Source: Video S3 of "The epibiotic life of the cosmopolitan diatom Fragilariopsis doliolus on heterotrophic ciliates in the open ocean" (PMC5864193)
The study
The authors use microscopy, DNA sequencing and Tara Oceans data to describe an association between a chain-forming pennate diatom, Fragilariopsis doliolus, whose chains are barrel-shaped, and tintinnids, ciliates that live in a test called a lorica and bear membranelles at the oral end.

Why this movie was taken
It is one of four live recordings of the association. Natural plankton was collected off Ubatuba, Brazil (20 µm mesh net, June–July 2017), kept at 21–23 °C and viewed soon after sampling in a dish on an inverted microscope (40X objective, high-speed camera). It is a single transmitted-light view with no stain or fluorescent marker described. Other plankton and particles share the field; the text names the dinoflagellate Ceratium for this video. The tintinnid species is not stated. Recordings were taken at 500 or 1000 frames per second and stored at 30; which rate applies here is not stated, and many frames in the file are repeats. No clock is printed. Scale bar 50 µm.

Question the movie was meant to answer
How does the live diatom–tintinnid pair behave, and does it move, when other organisms are nearby?

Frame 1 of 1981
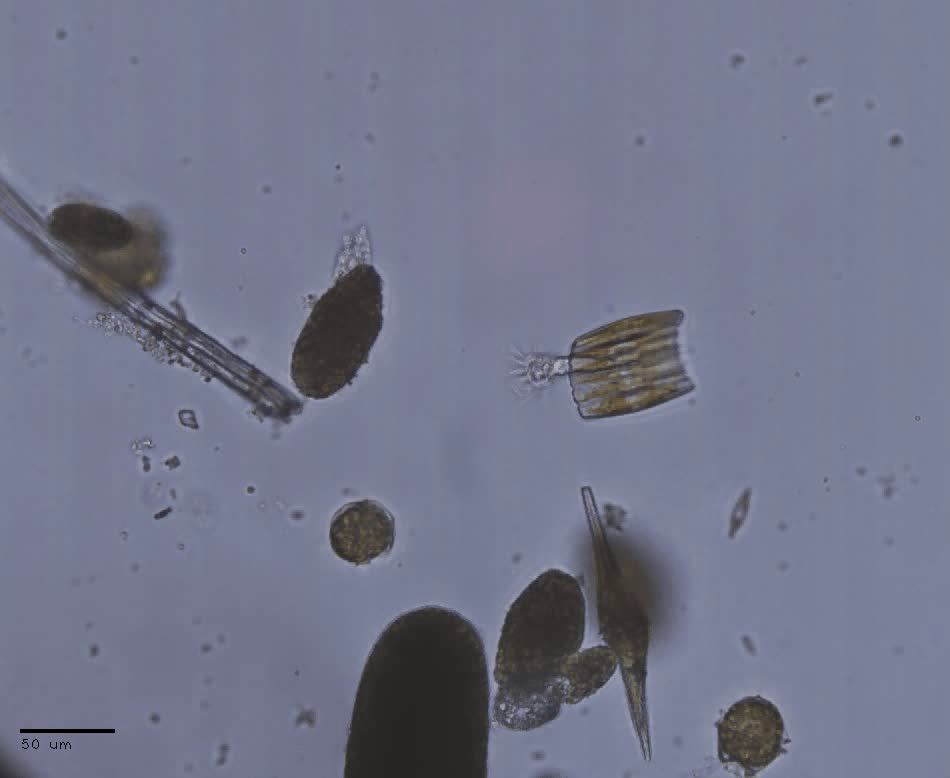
The system is a two-partner consortium: a motile tintinnid ciliate carrying a chain of the photosynthetic diatom *Fragilariopsis doliolus*. The diatom's silica-walled cells lie side by side in a curved, barrel-shaped chain roughly 60 µm long, their dense patches probably pigmented plastids. The tintinnid's oral end projects from one end of the barrel with a crown of membranelles, compound cilia, fanned outward; a faint tapering outline, probably its lorica or cell body, continues beneath the chain.

In tintinnids generally, beating membranelles both pull the cell forward, oral end leading, and draw in small prey, while a contractile stalk can withdraw the cell into the lorica. This diatom has no flagella or cilia, so any swimming by the pair should come from the ciliate, which must also move the silica load. What each partner gains is not settled by this view; transport for the diatom is one plausible benefit.

The movie asks whether the joined pair moves, and how it behaves among neighbours, which here include a long-horned cell, probably the *Ceratium*, and dark oval bodies that may be faecal pellets.

At this moment the tintinnid is extended rather than withdrawn, and the chain looks intact, consistent with an active host. One frame cannot show beating or travel.

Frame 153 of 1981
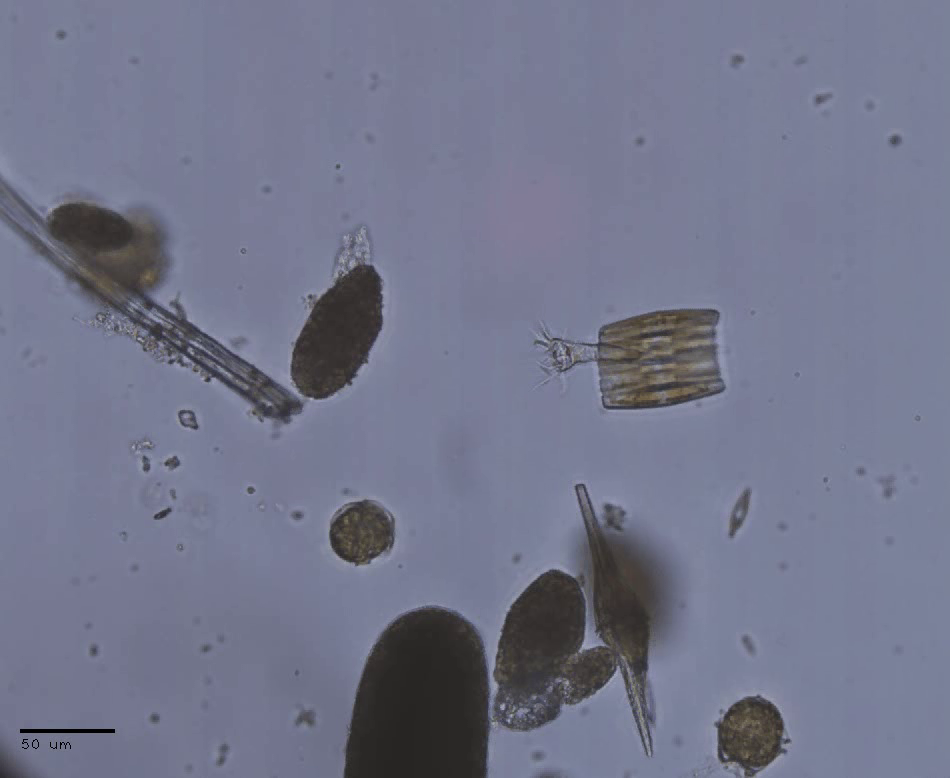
The pair is travelling, but backward. The barrel's rear end leads and the tintinnid's oral end trails, so the oral-end-first swimming described earlier does not fit this interval. The consortium covers about 15 µm, slowing toward the end, and its axis swings by several degrees, while most neighbouring particles stay put, which argues against drift of the whole field. The diatom chain keeps its barrel shape and moves as one unit with its host. Its plastid pattern changes as the chain's projected length grows from about 67 to 72 µm and its curved rims straighten, so the pair is probably levelling out from a tilt in depth, not rolling over.

The tintinnid stays extended, and its membranelles pass through different postures, curled, swept forward and splayed, so they are beating. Their net thrust is probably directed away from the crown. Oligotrich-type membranelle zones can switch between forward and backward propulsion (PMC7384128), but the stroke direction is not resolved here, and local flow could contribute.

The *Ceratium*-like cell also pivots by a few micrometres, either from its own flagella or from stirred water. No contact with the pair is visible.

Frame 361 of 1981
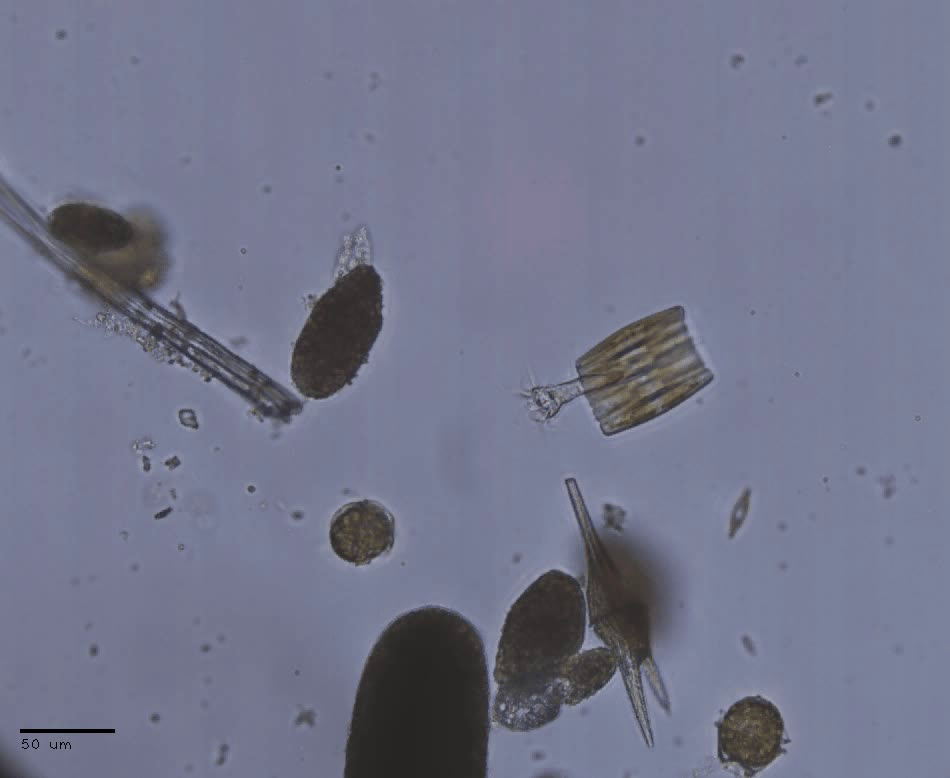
The tintinnid has stopped backing up and is now steering its diatom load into slow oral-end-first travel. The pair first turns almost in place, then advances about 10 µm, mostly in the second half of the interval. Its axis swings roughly 20°, bringing the oral end round toward the *Ceratium*. Nearby particles hold still, so bulk flow is unlikely to carry the pair.

The membranelles keep changing posture around an extended cell body. The host probably turns by beating them unevenly around the crown and moves ahead when their net thrust reverses, though individual strokes are not resolved. The *F. doliolus* chain turns rigidly with the host, and its plastid pattern is almost unchanged, so the turn happens in the plane of view with little rolling.

The *Ceratium*-like cell does roll, bringing a second posterior horn into clearer view. Its own flagella or the ciliate's current could cause this. The distance from the tintinnid's crown to the long horn narrows from about 70 to 45 µm without contact, which does not by itself show attraction.

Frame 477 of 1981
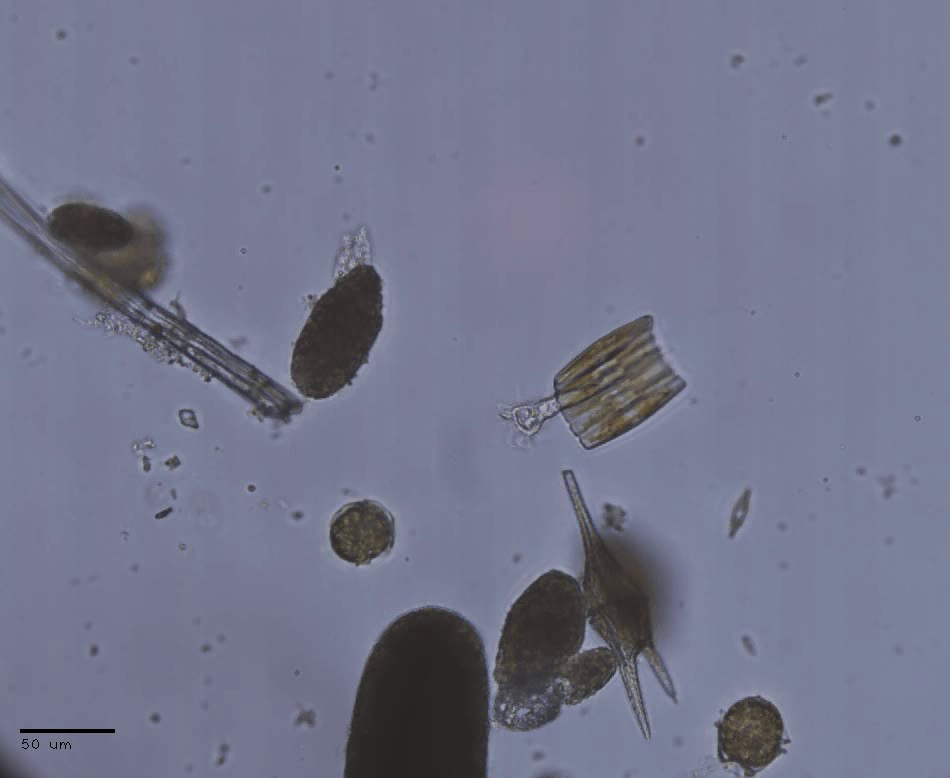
The tintinnid is now cruising oral end first, with the turn mostly finished. It tows the *F. doliolus* chain about 15 µm at a nearly constant pace, while the axis swings only about 5° further, so its membranelles are probably giving steady forward thrust with a small turning bias. They pass from widely splayed to more folded while the cell body stays extended. The chain keeps its barrel shape, but its projected length shrinks by about 5% and its rims begin to curve, suggesting that the pair is tipping in depth as it swims; its cells keep their places across the barrel, so it has hardly rolled.

The *Ceratium*-like cell creeps about 4 µm along its long axis, anterior horn leading, and its shorter posterior horn swings outward. Debris beside it does not move, which favours its own flagella over stirred water; in dinoflagellates generally, the two flagella together drive both advance and rotation. The gap between barrel and horn tip roughly halves, to about 15 µm, yet the tintinnid neither withdraws nor reverses. It is passing the horn rather than heading straight at it, so pursuit is not indicated.

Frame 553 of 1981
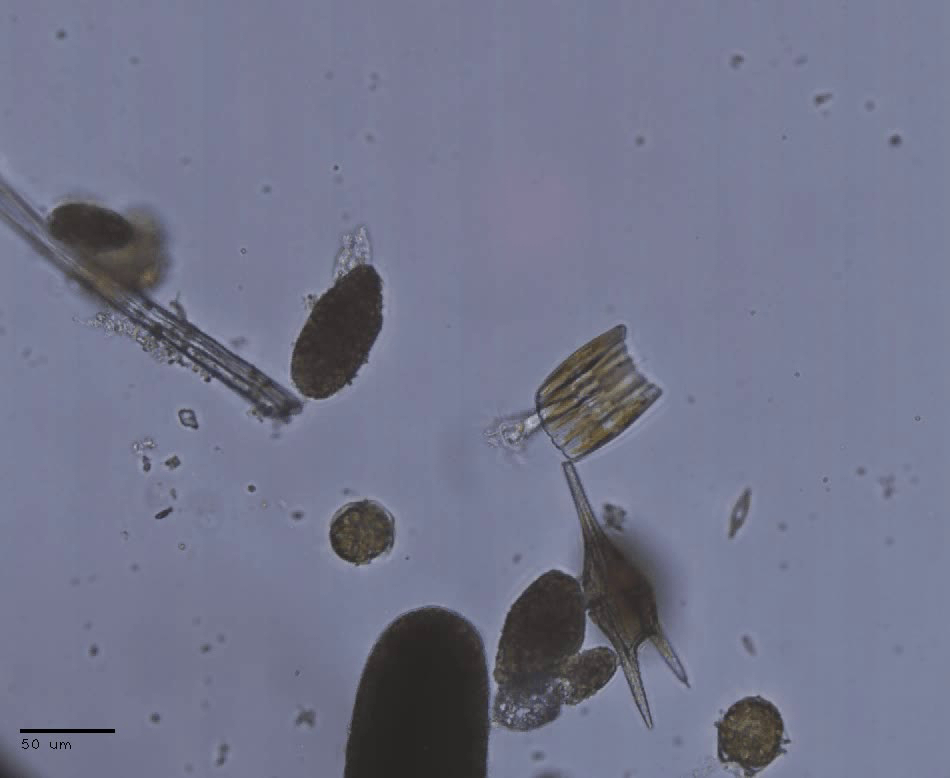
The tintinnid keeps towing its diatom chain oral end first, and the *Ceratium* advances to meet it, so the two are now at or near contact. The pair moves about 13 µm, speeding up by roughly 40% with only a few degrees of turn, while the *Ceratium* creeps about 5 µm, anterior horn leading, and its shorter posterior horn swings further outward. Debris beside it stays put, again favouring its own flagella. Both cells therefore close the gap, from about 15 µm to almost nothing.

The horn tip reaches the oral-side edge of the *F. doliolus* barrel, beside the tintinnid's soft cell body. Both are in focus, so they lie at similar depths, but a single projection cannot prove touch. The chain's projected length keeps shrinking, so the pair is arriving tilted in depth. Neither partner is visibly deflected.

The host remains extended, its membranelles alternately fanning and folding. In many ciliates, touch at the front triggers ciliary reversal; no such response appears yet. Perhaps there has been no real contact, or the rigid silica chain takes the touch for the ciliate.

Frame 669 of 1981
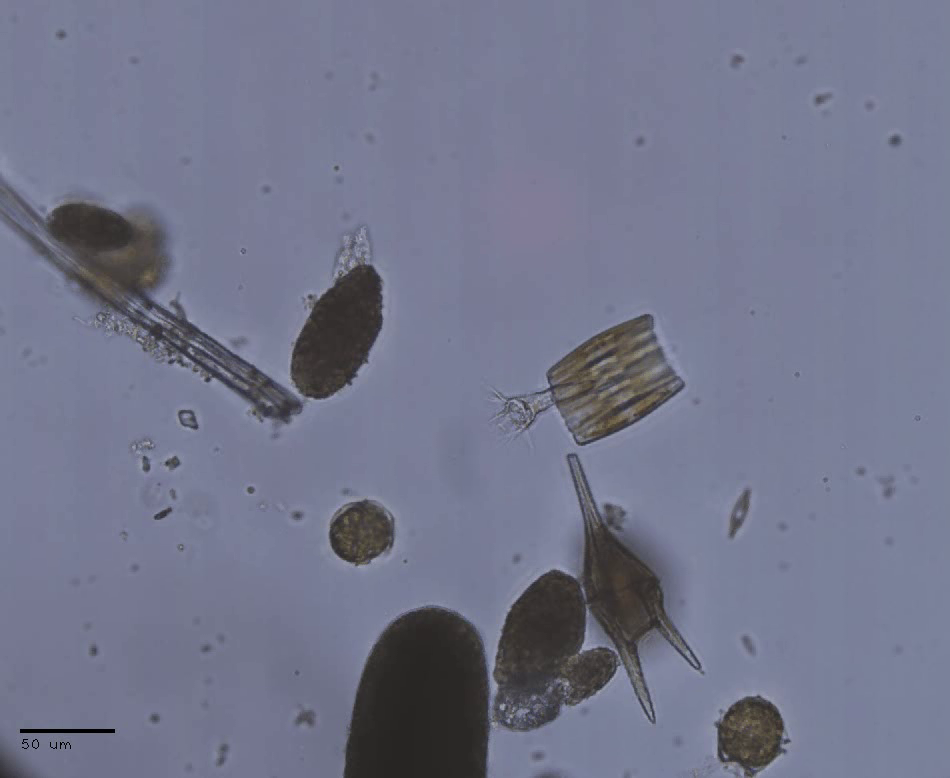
The tintinnid has abandoned its advance and is backing its diatom load away from the *Ceratium*. It first pushes forward about 4 µm, until the *F. doliolus* rim meets or overlaps the horn tip, then switches from full forward speed to backing almost at once, within about twenty frames of the first overlap. It retreats roughly 16 µm, fastest at the start and then slowing, rear end leading, while its oral end swings about 8° away from the horn and the chain levels out of its tilt, leaving a gap of about 6 µm. The *Ceratium* keeps rolling and advances about 5 µm, some of it as the barrel pulls away, so the pair makes the separation.

The horn tip slides about 2 µm sideways while the rim closes on and overlaps it, which suggests a mechanical interaction, though its own rolling or the ciliate's current could do the same.

The earlier note's lack of response was therefore premature. This resembles an avoiding reaction; in *Paramecium*, contact triggers reversal in only about a tenth of encounters and often after a delay (PMC10206458). Here the rigid chain might transmit a bump to its host, or the membranelles might sense the obstacle. But the tintinnid also backed up earlier without a neighbour close by, so coincidence remains possible.

The cell body stays extended rather than withdrawing, and its membranelles spread wider during retreat, though stroke direction is unresolved. The chain stays intact.

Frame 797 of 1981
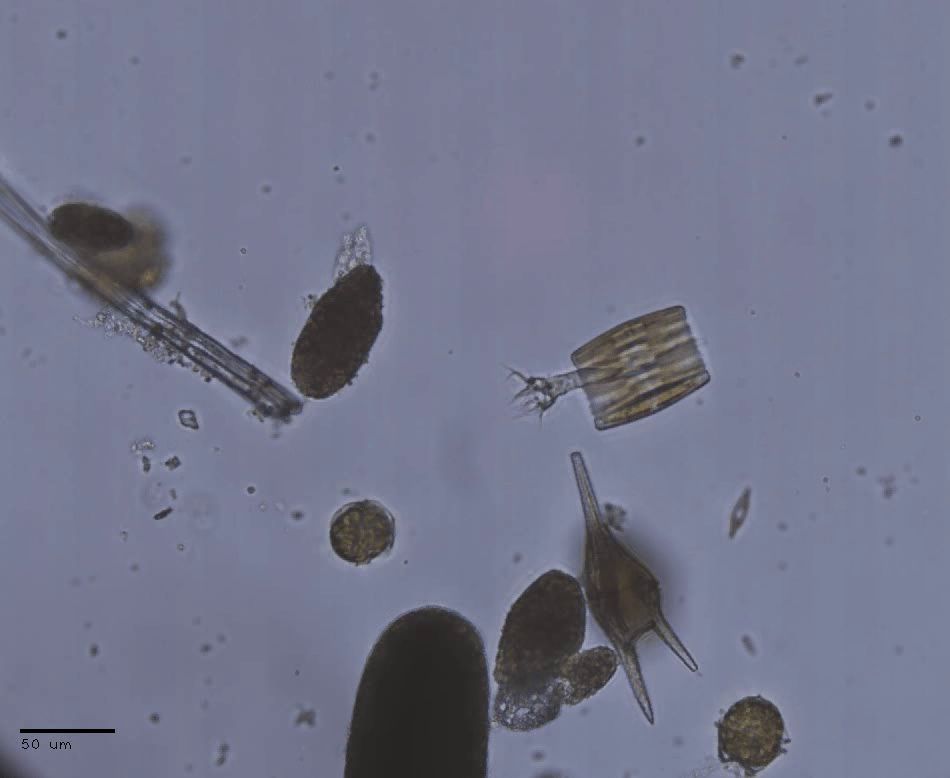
The tintinnid keeps backing its diatom load away from the *Ceratium*, so the reversal is sustained rather than a brief recoil. The pair travels another 14 µm or so at a fairly even pace, rear end leading, and the gap to the horn widens from about 6 to 17 µm. At this size viscosity stops a cell almost as soon as thrust ends, and nearby particles stay put, so the membranelles must still be pushing well after any contact. That fits a reversed beat outlasting its trigger, or a spontaneous backing bout like the first one.

The axis swings about 6° more, carrying the oral end further from the horn, probably through uneven beating. The chain reaches its greatest projected length with straight rims, so its axis now lies nearly flat in the plane of view; its cells keep their places, so rolling is slight. The membranelles go from thinly splayed to bunched, so the earlier link between spreading and retreat does not hold. The extended host shows no withdrawal.

The *Ceratium* scarcely advances, but its shorter posterior horn now swings inward, consistent with continued rolling. It is not following the pair.

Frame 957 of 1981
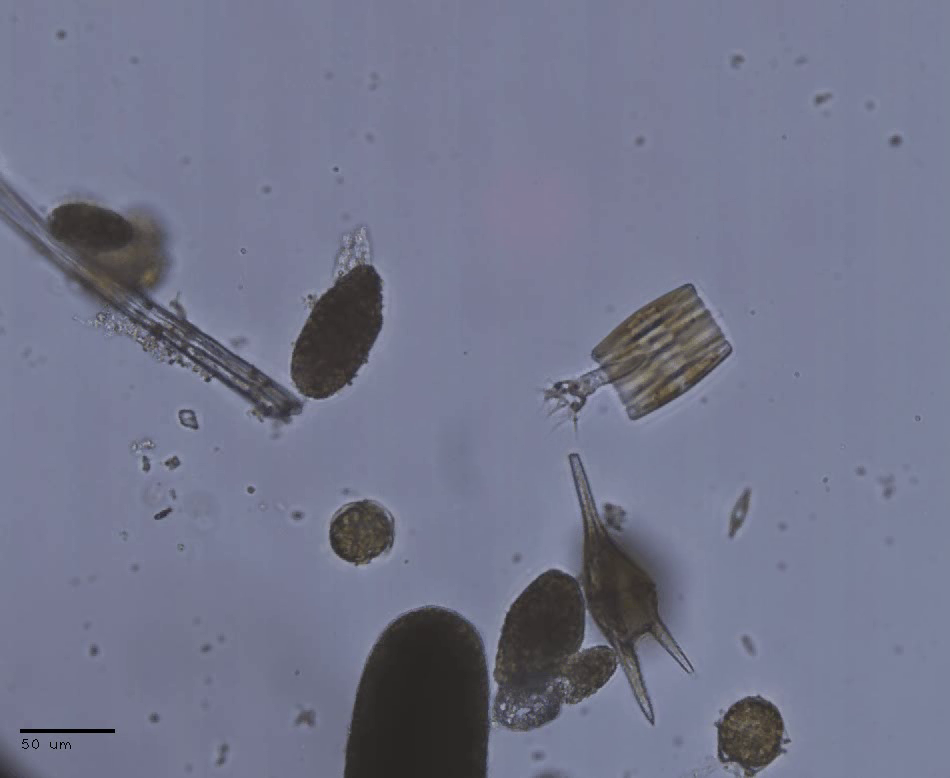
The tintinnid's first retreat gives way to a pivot, which brings its oral end back to the *Ceratium* before it abruptly backs off again. Backing fades within the first few micrometres, and the pair then turns about 15° nearly in place, probably because uneven beating around the crown leaves little net thrust. This pause and turn recall the later phase of a *Paramecium* avoiding reaction, but here the turn points the crown toward the obstacle, so it does not look directed away.

The *Ceratium* hardly moves, so the host makes this approach. Its membranelles sweep within a few micrometres of the horn, and one appears to reach the tip more than once. At the last of these the horn tip kicks about 2 µm away from the pair within a few frames, while debris beside it stays put, and in those same frames the pair starts backing, covering about 11 µm at roughly twice the average pace of the first retreat. A membranelle may have pushed off the horn, or reversed strokes may have thrown water at it; either way, the horn reports a sudden forward push from the crown.

A second retreat after a close encounter strengthens the avoidance reading, and now favours sensing by the membranelles, since the barrel rim is well clear. Spontaneous reversal remains possible. The host stays extended and the *F. doliolus* chain intact.

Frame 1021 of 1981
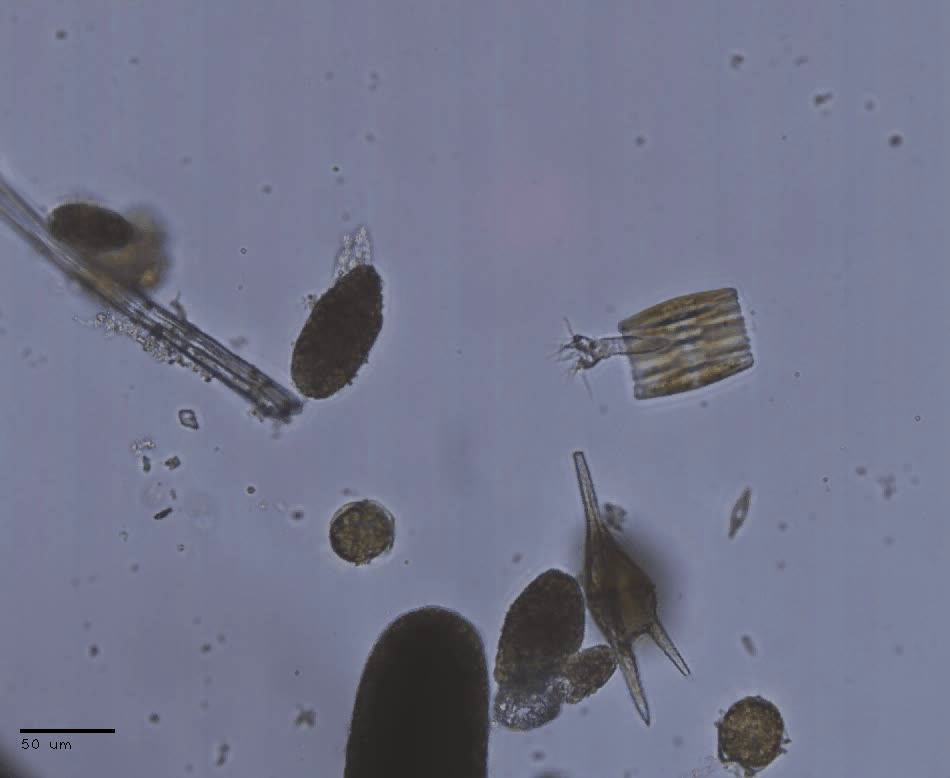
The tintinnid keeps up the backing that began at the horn, slowing as it goes, and this time turns its oral end away from the *Ceratium*. The pair moves about 13 µm, rear end leading, while its axis swings roughly 18°, more quickly as the backing weakens. The nearest membranelles end up nearly 30 µm from the horn, up from about 10 µm. The displaced horn tip drifts back about 2 µm to where it was before the retreat and the *Ceratium* otherwise stays, so the host makes the separation. This recovery suggests that the push on the horn faded with distance or as the strokes weakened.

Backing and turning together probably mean that the membranelles push backward but unevenly around the crown; they keep changing posture, though stroke direction is unresolved. Unlike the previous pivot, this turn opens a path past the obstacle, as a *Paramecium*-like back-and-turn response can. Since the two pivots went opposite ways, the turn direction may be chance rather than guided.

The tapering outline beneath the *F. doliolus* chain now shows clearly, continuous with the extended cell body. It is probably the tintinnid's body or lorica, supporting its placement against the hollow of the barrel. The chain turns rigidly with it.

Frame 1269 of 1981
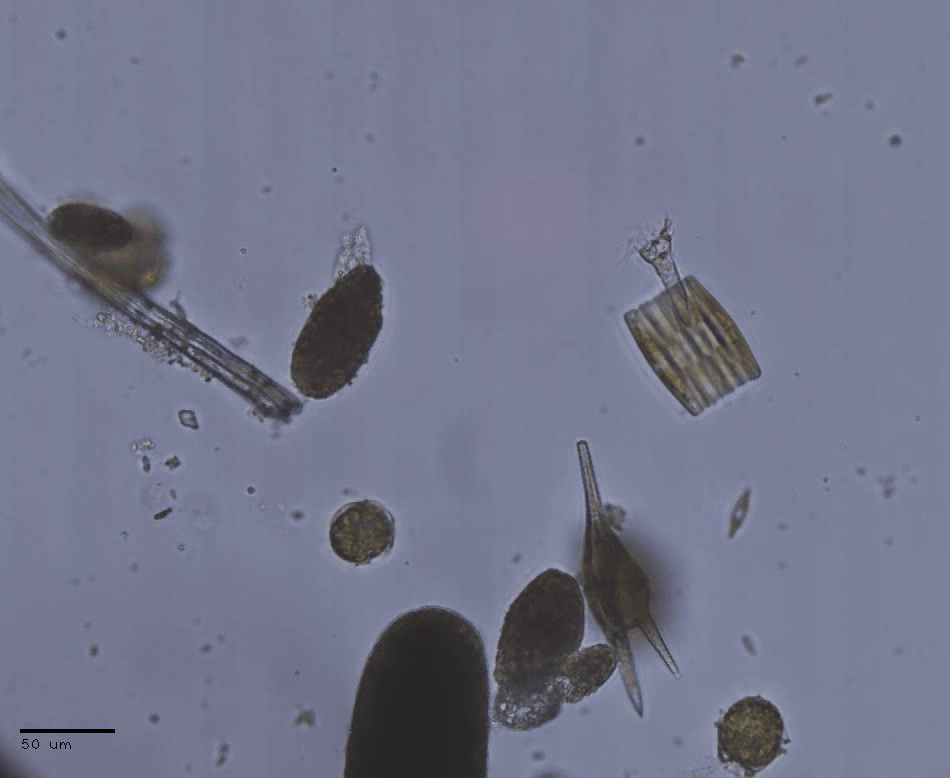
The tintinnid has largely stopped backing and is turning on the spot, so its oral end now points well clear of the *Ceratium*. The pair slides back only about 5 µm at first, then its centre barely moves while the axis swings some 70° at a fairly even rate, in the same direction as the preceding turn. The membranelles keep changing posture, so uneven beating around the crown probably leaves turning force with little net thrust. Such sustained reorientation fits the pivot phase of a *Paramecium*-like avoiding reaction better than the earlier, opposite turn did, although forward swimming has not resumed and a spontaneous turn remains possible.

The tapering body stays near the same flank of the intact *F. doliolus* chain, suggesting little rolling. Its off-centre position might help thrust turn the load.

The *Ceratium* creeps about 6 µm, horn leading, mostly late in the turn. Adjacent debris stays put, again favouring its own flagella.

